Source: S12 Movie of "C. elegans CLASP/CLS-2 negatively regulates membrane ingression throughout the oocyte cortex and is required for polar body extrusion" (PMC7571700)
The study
The authors film living C. elegans oocytes in meiosis I, in controls and in worms lacking one of three proteins needed to build the meiotic spindle (CLS-2, KLP-18 or MEI-1), and ask how spindle structure relates to the actomyosin contractile ring used in polar body extrusion.

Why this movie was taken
It is one of two control examples for comparison with the mutants. The oocyte was cut out of the worm (ex utero). It expresses NMY-2::GFP (green, non-muscle myosin II) and mCherry::H2B (magenta, histone, marks chromosomes). Spinning disk confocal stacks (1 µm steps, one every 10 s) were projected in 3D and rotated, with the stated aim of looking down on the contractile ring; the exact viewing angle in this file is not given. Left panel: both colours; right panel: apparently the green channel alone (not labelled). 27 frames, so about 4.5 min if every time point is kept. No clock or scale bar is visible.

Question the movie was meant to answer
Where is myosin relative to the chromosomes during meiosis I in a control oocyte, and how does its arrangement change over time?

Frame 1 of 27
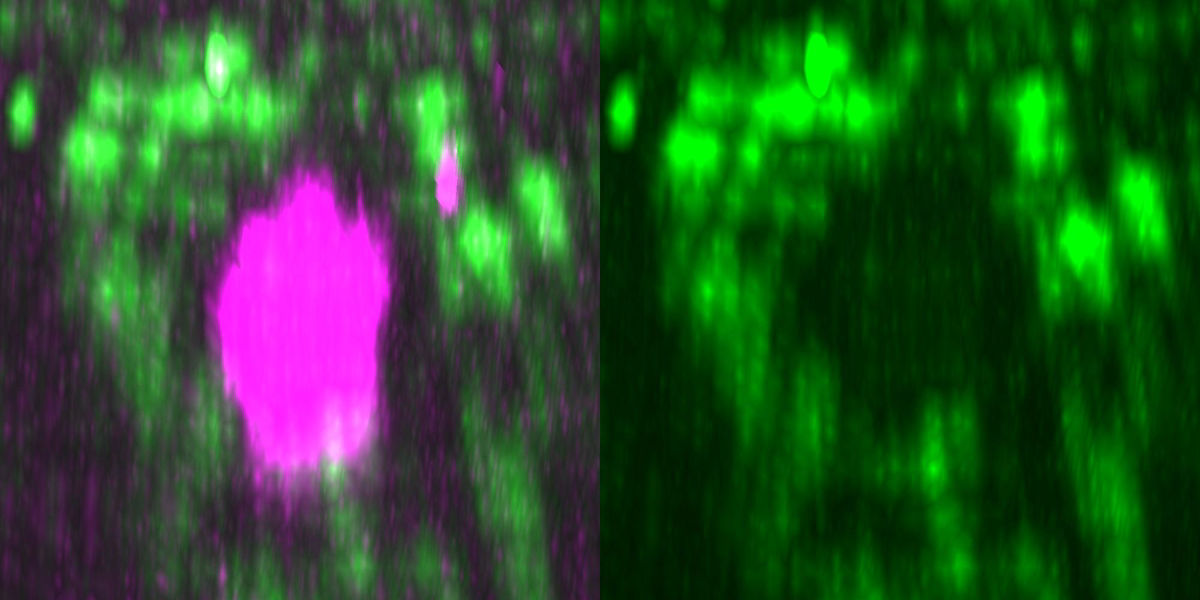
The system is the cortex of a C. elegans oocyte dividing very unequally, with half of its homologous chromosomes to be discarded in a tiny polar body. From other work, the small spindle, built without centrosomes, sits at the cortex and turns end-on to it around anaphase. RhoA signalling then drives actin and non-muscle myosin II (NMY-2) into a contractile ring over the spindle. Myosin contractility elsewhere in the cortex is thought to help push the membrane outward through the ring, which constricts between the separating chromosome sets. CLS-2, KLP-18 and MEI-1 shape the spindle, so depleting them tests how much its structure guides the ring; this control sets the baseline.

Here, NMY-2 has already gathered around the chromosomes but has not formed a continuous ring. It sits in separate clusters, strongest along one side and at one flank, with weaker streaks elsewhere, around a broad myosin-poor zone in which the H2B-marked chromosomes lie. That is probably a ring in early assembly, with the clearing marking cortex above the spindle. The chromosomes form a single mass; seen roughly end-on, two separating sets could overlap, so I can't tell metaphase from early anaphase. Projection may also stretch the mass and the streaks, so I wouldn't read their length as spindle shape.

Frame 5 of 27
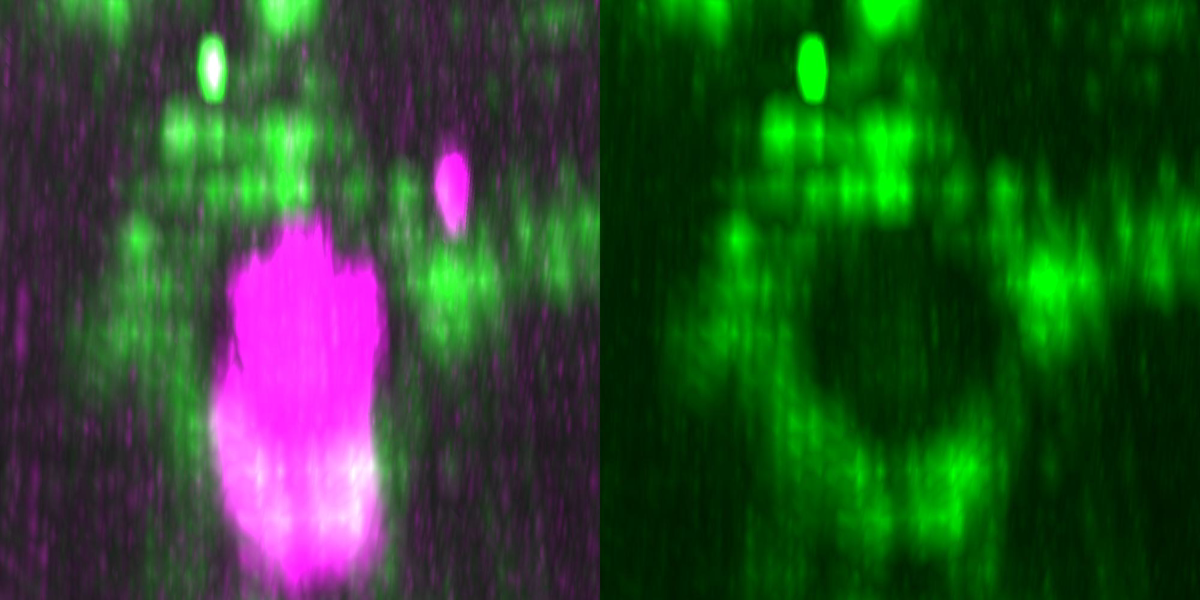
The scattered NMY-2 clusters are organising into a recognisable contractile ring. Over about 40 s, if every time point was kept, myosin strengthens on the side that was sparsest at first and by now forms a broad arc there, while streaks outside it fade and the flanking clusters shift inward. The myosin-poor cortex they surround becomes smaller and rounder. The ring is still patchy, thinnest between the new arc and one flanking cluster. Local RhoA-driven recruitment and actomyosin flow toward the spindle site could both contribute; the inward shift hints at flow, but projection can't separate them.

Meanwhile the H2B-marked mass lengthens steadily, by about a fifth, without widening. Only the end near the new arc advances; the opposite end follows it more slowly, so the mass also shifts toward the arc while the bright myosin spot outside the ring stays put. The lengthening fits homologs separating in early anaphase, seen obliquely, although spindle rotation could also lengthen the projection. Chromosomes now overlap the arc, probably because myosin lies in front of or behind them in depth, rather than on them.

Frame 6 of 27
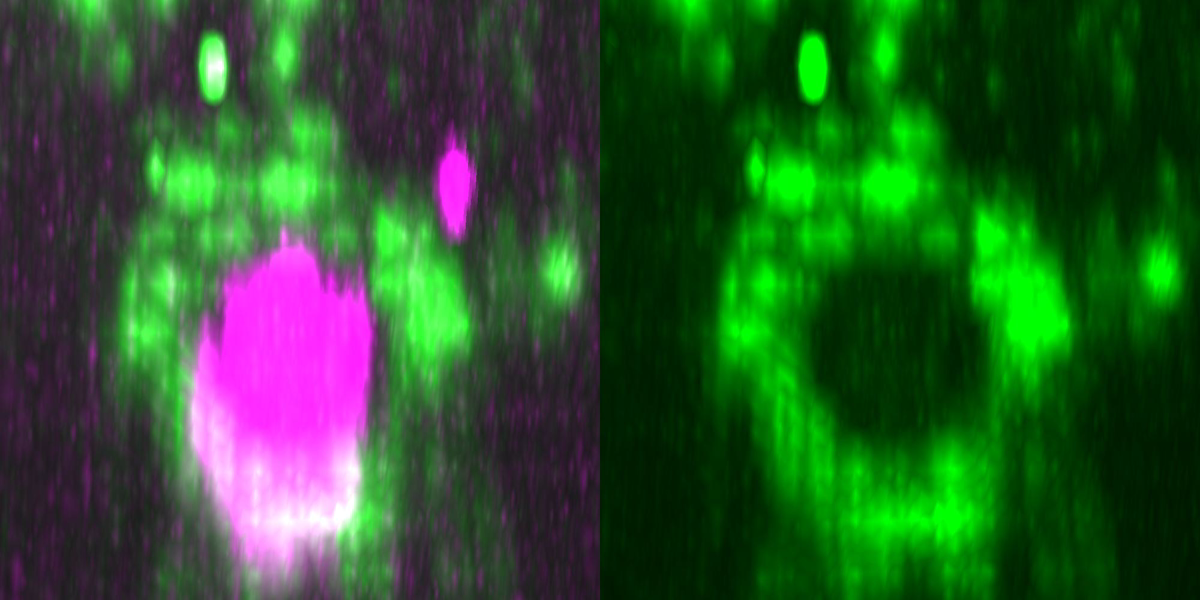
NMY-2 now joins into a nearly complete ring around the spindle site, a quick step for a single 10 s interval. The flanking cluster on the weaker side brightens, spreads along the rim and extends inward, the newer arc brightens markedly, the opposite flank becomes more continuous with it, and the clusters facing the arc across the ring move toward the opening. A bright myosin spot outside the ring stays put, so whole-oocyte drift is unlikely; this strengthens the case for cortical flow, probably with local recruitment as well. The thin stretch between flank and newer arc persists, so the ring is still uneven.

The myosin-poor opening loses about a third of its area, mainly because the edge facing the arc and the brightening flank move in. That could be early constriction or simply myosin filling in the rim.

The H2B mass no longer lengthens; both its ends draw in and it shortens by just under a tenth. In other control oocytes the ring forms early in anaphase B (PMC10569601), so two sets may already be overlapping in this view. Spindle tilting could shorten the projection whether or not homologs are separating, so from these frames my early-anaphase reading remains tentative.

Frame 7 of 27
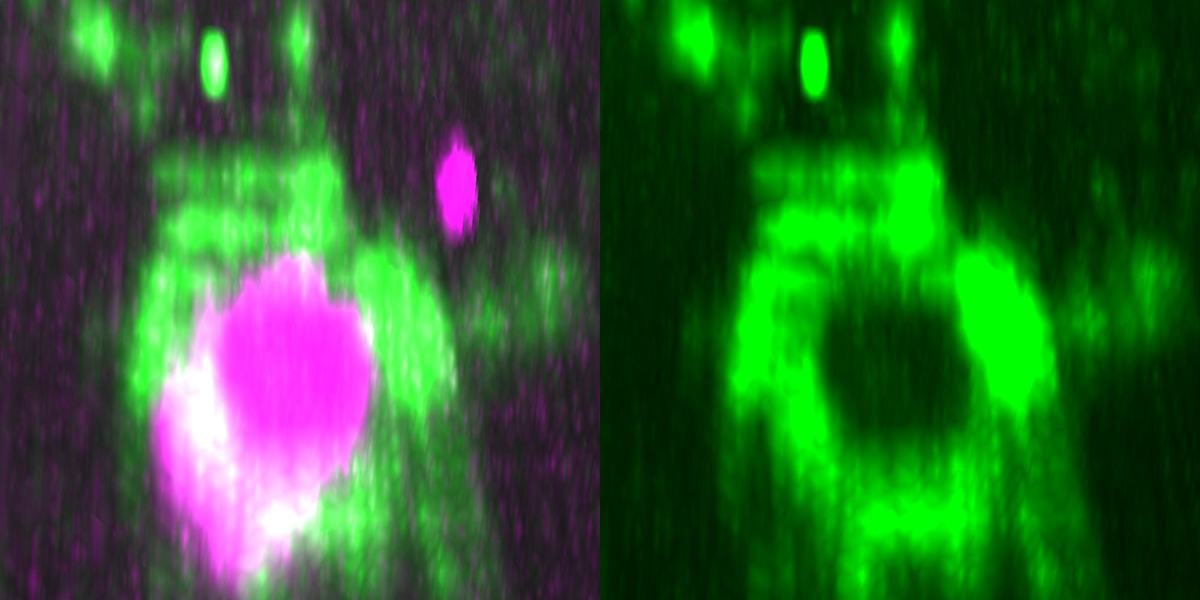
The ring is condensing and starting to close in, with NMY-2 packing into fewer, denser segments. One flanking cluster becomes a compact, very bright block along the rim, the opposite flank gains a second band on its inner side, and the far-end clusters move inward again and partly fuse. The opening narrows from both sides and from its far edge to little more than half its area 10 s earlier, while the bright spot outside stays put. With the rim dense on both flanks, early constriction now looks likelier than last time, although myosin accumulating inward would look similar. Fusion of patches suggests contractile flow bundling the actomyosin; the added brightness probably reflects more recruitment too. The newer arc brightens further, but its link to the brightest flank stays weak.

The H2B signal now has a rounded part inside the opening and a tail extending past the rim on the opposite side. That would fit two homolog sets separating along a tilted spindle, but no gap divides them, so anaphase remains tentative.

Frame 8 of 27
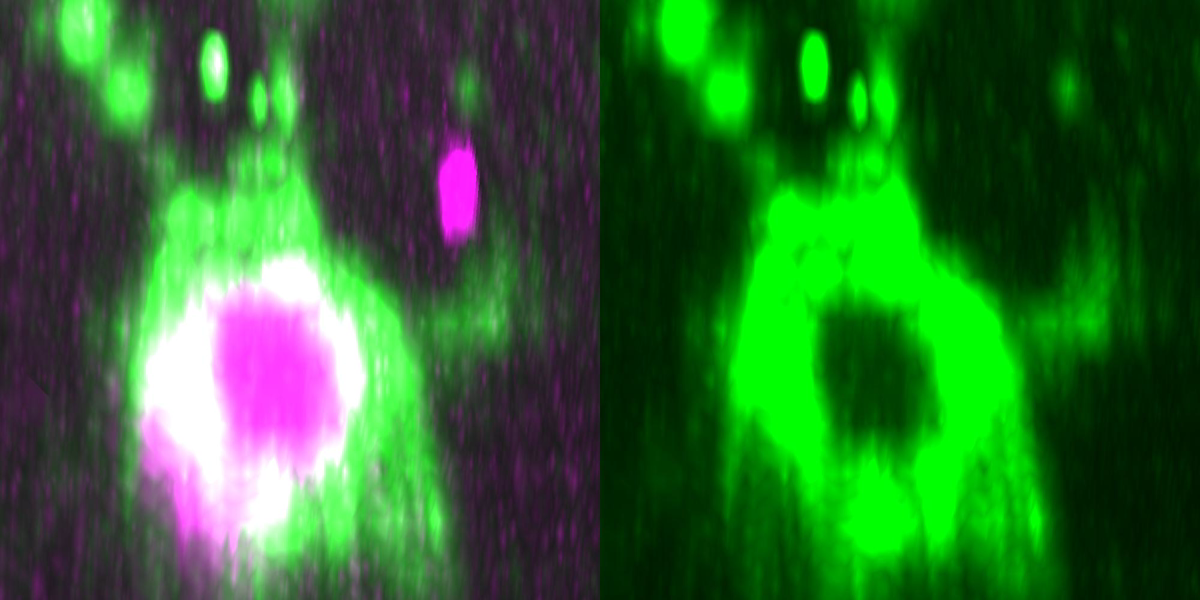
The ring now closes on itself and constricts as one structure. NMY-2 joins the far-end bands and both flanks into one thick, dense collar, and the weak link between the brightest flank and the newer arc is largely bridged. The myosin-poor opening narrows further, and the collar's outer edge also moves inward at the far end and along the brightest flank, while the bright spot outside stays put. Inward filling alone would not move the outer edge, so contraction is better supported than before. The opposite flank's outer edge barely shifts, so closure is uneven. The abrupt brightening probably combines compaction with recruitment, though the signal is too saturated to compare amounts.

Away from the ring, cortical myosin also gathers into brighter foci, which suggests contractility is rising beyond the rim.

The H2B tail shortens while the rounded part stays within the ring. The chromosomes now overlap much of the collar, probably at a different depth. With no gap visible, anaphase remains unconfirmed.

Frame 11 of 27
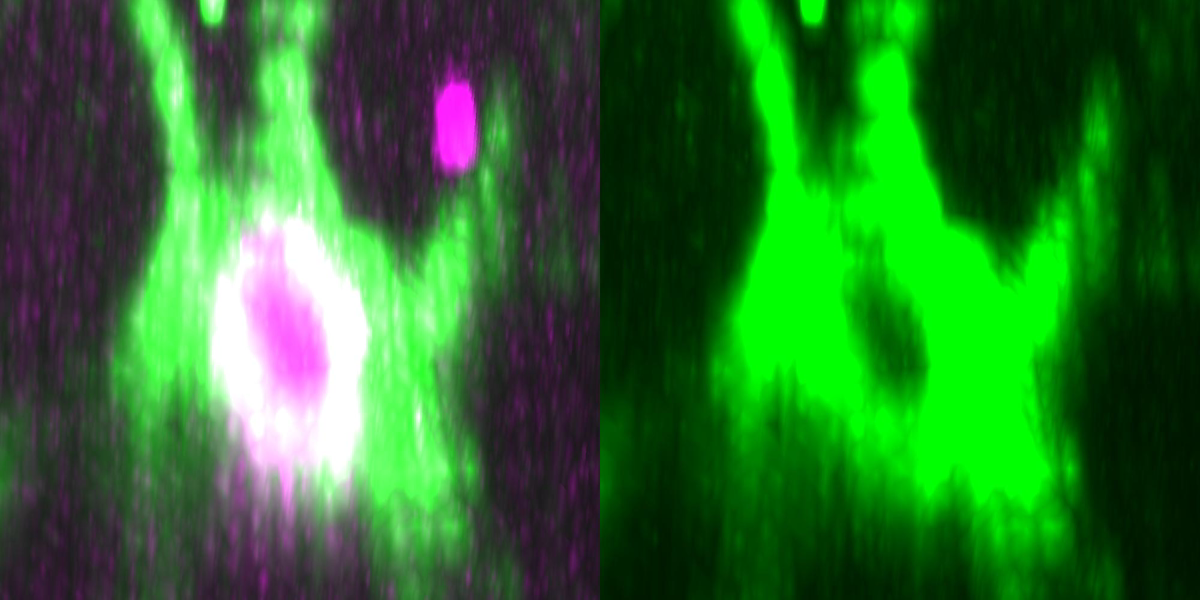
The contractile ring has constricted into a slanted slit, roughly two-fifths of the area it enclosed 30 s earlier. It closes somewhat more from the sides, with the largest narrowing in the first 10 s, so closure is uneven. NMY-2 thickens most on the flank facing a small, separate H2B-positive body of uncertain identity, while the newer arc thins toward the other flank.

Cortical myosin foci beyond the rim coalesce into two cables joined to the collar, and a faint streak on the thick flank strengthens and connects too. Tension from the ring probably aligns cortical actomyosin, though the cables could also mark furrow folds; furrowing outside the ring is known in these oocytes (PMC10569601).

After the first 10 s, ring and H2B-positive body shift together, so some whole-oocyte movement is likely and I rely on opening size, not position.

The chromosome mass loses its tail and becomes a narrower oval centred on the opening. That fits the spindle turning end-on through the ring, which would hide any homolog gap; anaphase remains unconfirmed.

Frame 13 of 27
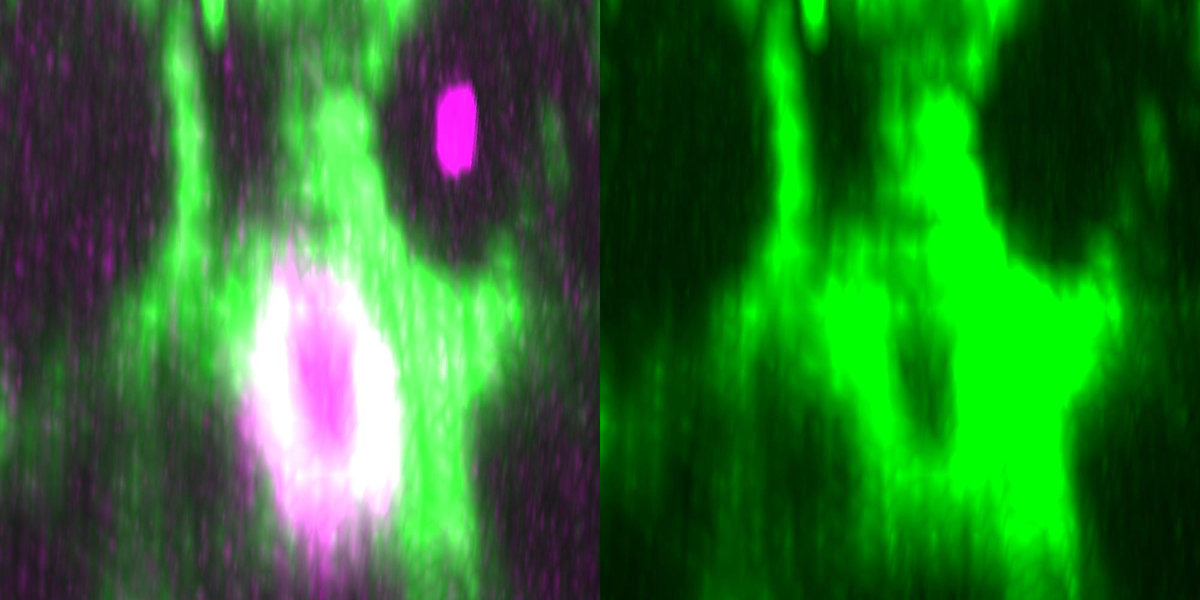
The ring changes more in arrangement than in size. Its slit-like opening swings more upright and narrows only slightly, so constriction appears slower than in the previous interval. NMY-2 becomes more lopsided: the flank facing the small H2B-positive body stays thick, while the opposite flank thins sharply in the last 10 s, and its link to the neighbouring cable weakens. That flank may be losing myosin, or turning edge-on as the cortex folds; projection can't separate these.

The ring and chromosomes shift together while the small H2B-positive body stays put, so this is not simple whole-oocyte drift. Cortical flow or unequal tension could drag them sideways; if the view is tilted, inward movement of the ring would look similar.

The streak on the thick flank shortens toward the collar, as if reeled in, while the central cable stays attached. The chromosomes remain centred on the opening as one mass, so homolog separation is still unresolved.

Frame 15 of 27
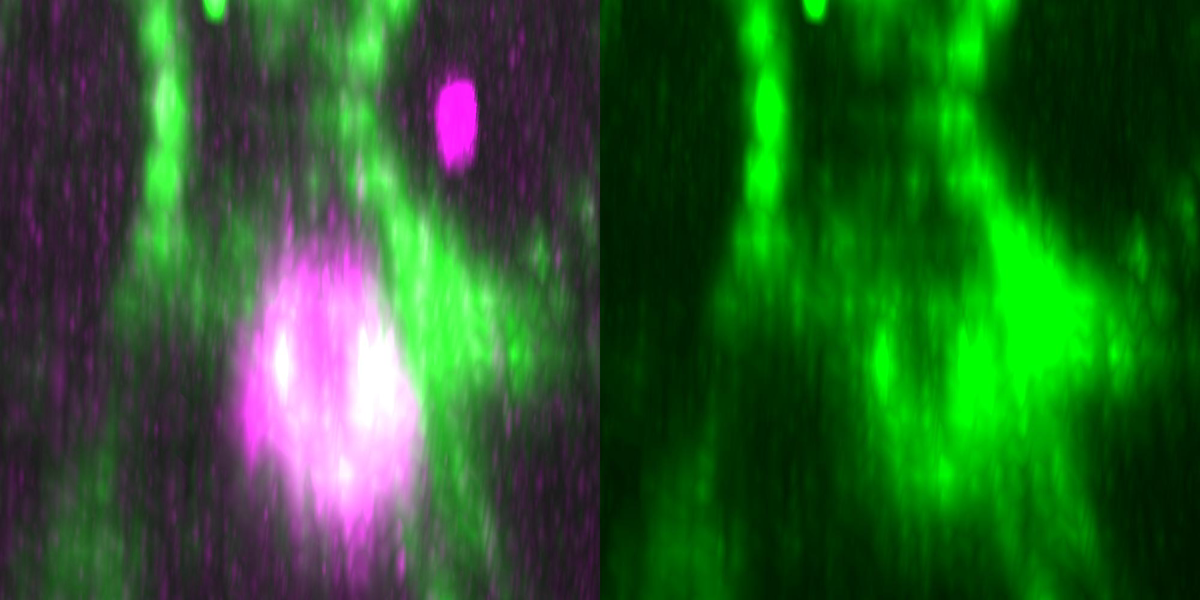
The contractile ring is shedding or dispersing much of its dense NMY-2, leaving a smaller, patchier collar. The flank away from the small H2B-positive body thins first, over 10 s, to a narrow strip and then a short spot. The thick flank follows, resolving into a compact inner segment beside the opening and a broader outer mass. What I called one thick flank was therefore probably at least two overlapping structures, perhaps ring plus folded cortex.

The opening hardly narrows, while its end toward the cables becomes faint, so I wouldn't read the myosin loss as completed closure. Myosin may be disassembling as the ring ingresses, or the ring may be tilting. Bleaching or focus loss alone is unlikely because the cable on the thin side brightens. That cable draws away as its link to the ring fades and the central cable weakens, suggesting locally altered tension.

The chromosomes broaden into a rounder mass still overlapping the ring, with no gap, so homolog separation remains unresolved.

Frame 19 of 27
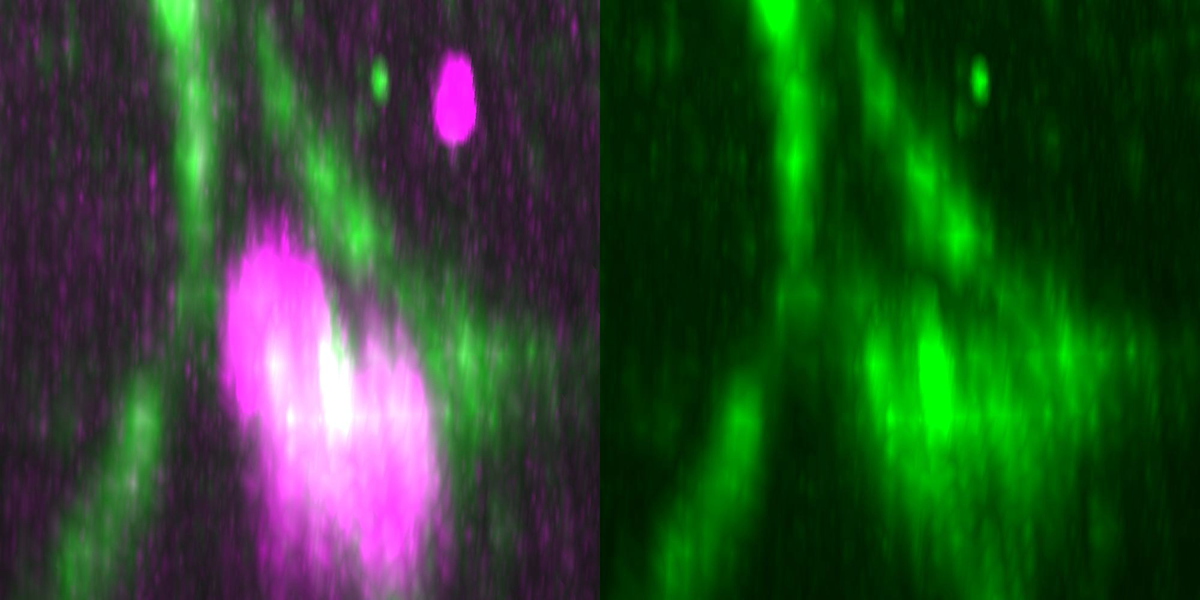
The homologs are probably separating: the H2B mass, single until now, begins to notch in the last 20 s and resolves into two offset lobes joined at the base. The small H2B-positive body shifts with the chromosomes early in the interval, so some whole-oocyte movement occurs then, but it barely moves while the notch forms, so drift does not explain the lobes. The brightest remaining NMY-2 bar projects into the notch, as expected if the ring closes between two sets. However, the lobes still touch and depth is collapsed, so spindle tilt could also have exposed them.

The ring keeps losing dense myosin while it narrows. The outer mass fades first, then the inner segment, leaving two bars in a diffuse haze. Their spacing falls by about two-fifths, mostly in the first 20 s, so disassembly probably accompanies constriction or ingression. Closure isn't shown.

The central cable detaches from the thick flank within 20 s, then slants and dims, suggesting a lost mechanical link. On the thin side, a lower streak sharpens and lines up with the upper cable, perhaps along one cortical fold.

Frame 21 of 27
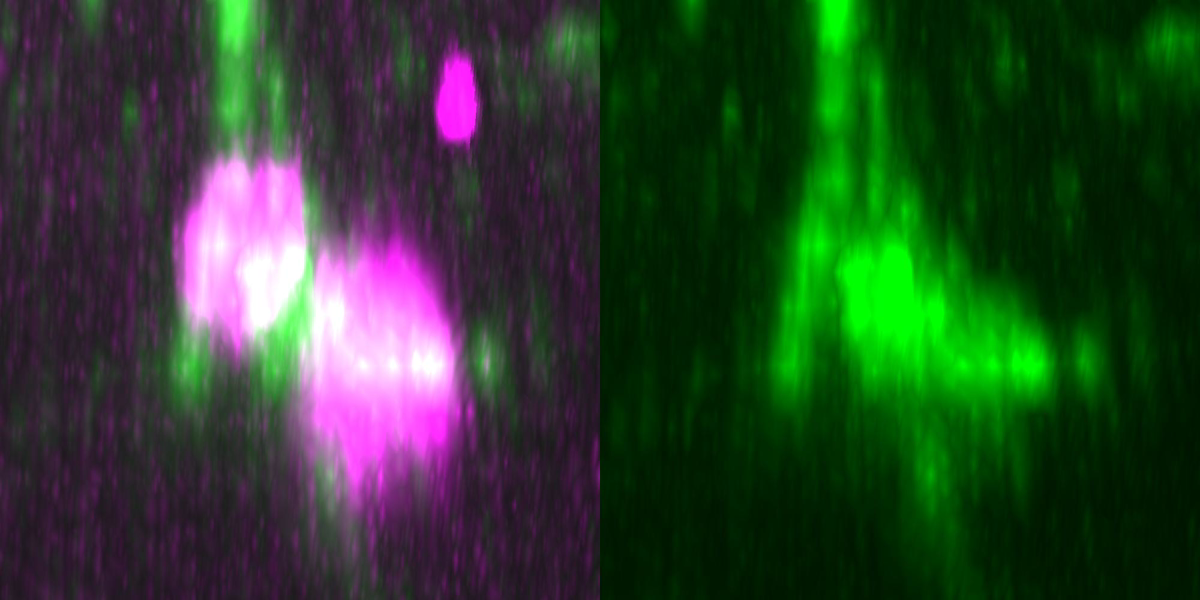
The homologs now resolve as two sets, making anaphase the best reading, with the contractile ring collapsing between them. The notch deepens over the first 10 s, then most of the remaining H2B bridge gives way to a narrow NMY-2-lined boundary. Tilt may help expose it, because the line joining the sets also rotates.

NMY-2 loss reverses locally: the two bars merge into one dense patch at the junction within 10 s, and no opening is resolved. Compaction of a nearly closed ring probably explains this, perhaps with new recruitment. Neither membrane closure nor scission is visible. The patch then overlaps one set more than the other, while a myosin band extends across the second, probably at another depth.

In the last 10 s, the thin-side cable and lower streak sweep in to join the ring, and the fading central cable swings toward them. Both chromosome sets shift cableward while the small H2B-positive body stays put. Cortex is probably being gathered into a closing furrow, though a turning fold would look similar.

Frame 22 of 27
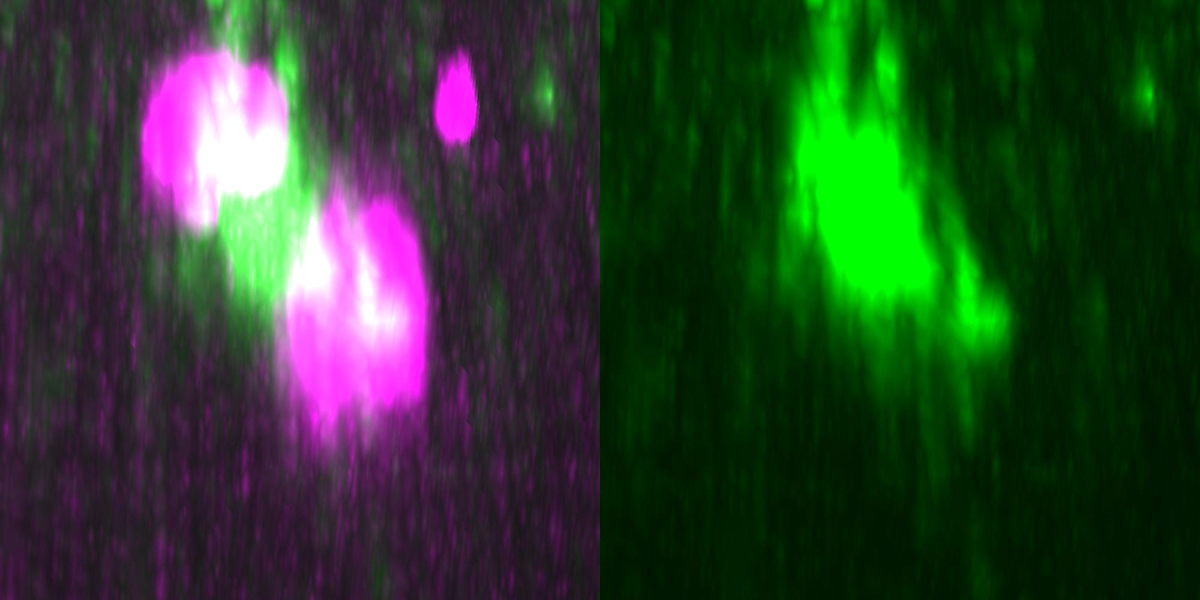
The homologs are now clearly two separate sets, which strengthens the anaphase reading: H2B no longer bridges them, and NMY-2 fills the gap. The distance between sets grows by roughly a third within 10 s. The cableward set moves much farther than its partner, while the small H2B-positive body stays put. Spindle elongation and outward movement of one set are both plausible, but the axis also rotates, so tilt could exaggerate the separation.

NMY-2 expands from a compact patch into a dense, elongated mass reaching from over the cableward set through the gap to the edge of the other. The cables shorten into its top, and the lower streak fades, supporting gathering of cortex. NMY-2 across the whole field does not rise, so redistribution alone could build the mass; new recruitment is possible but not shown, because saturation hides part of the signal. In other work, this ring converts into a tube between the chromosome sets; this mass could be that transition, although projection stretch could mimic it.

The myosin band over the second set contracts into a slanted strip. No opening is resolved, and scission cannot be judged.

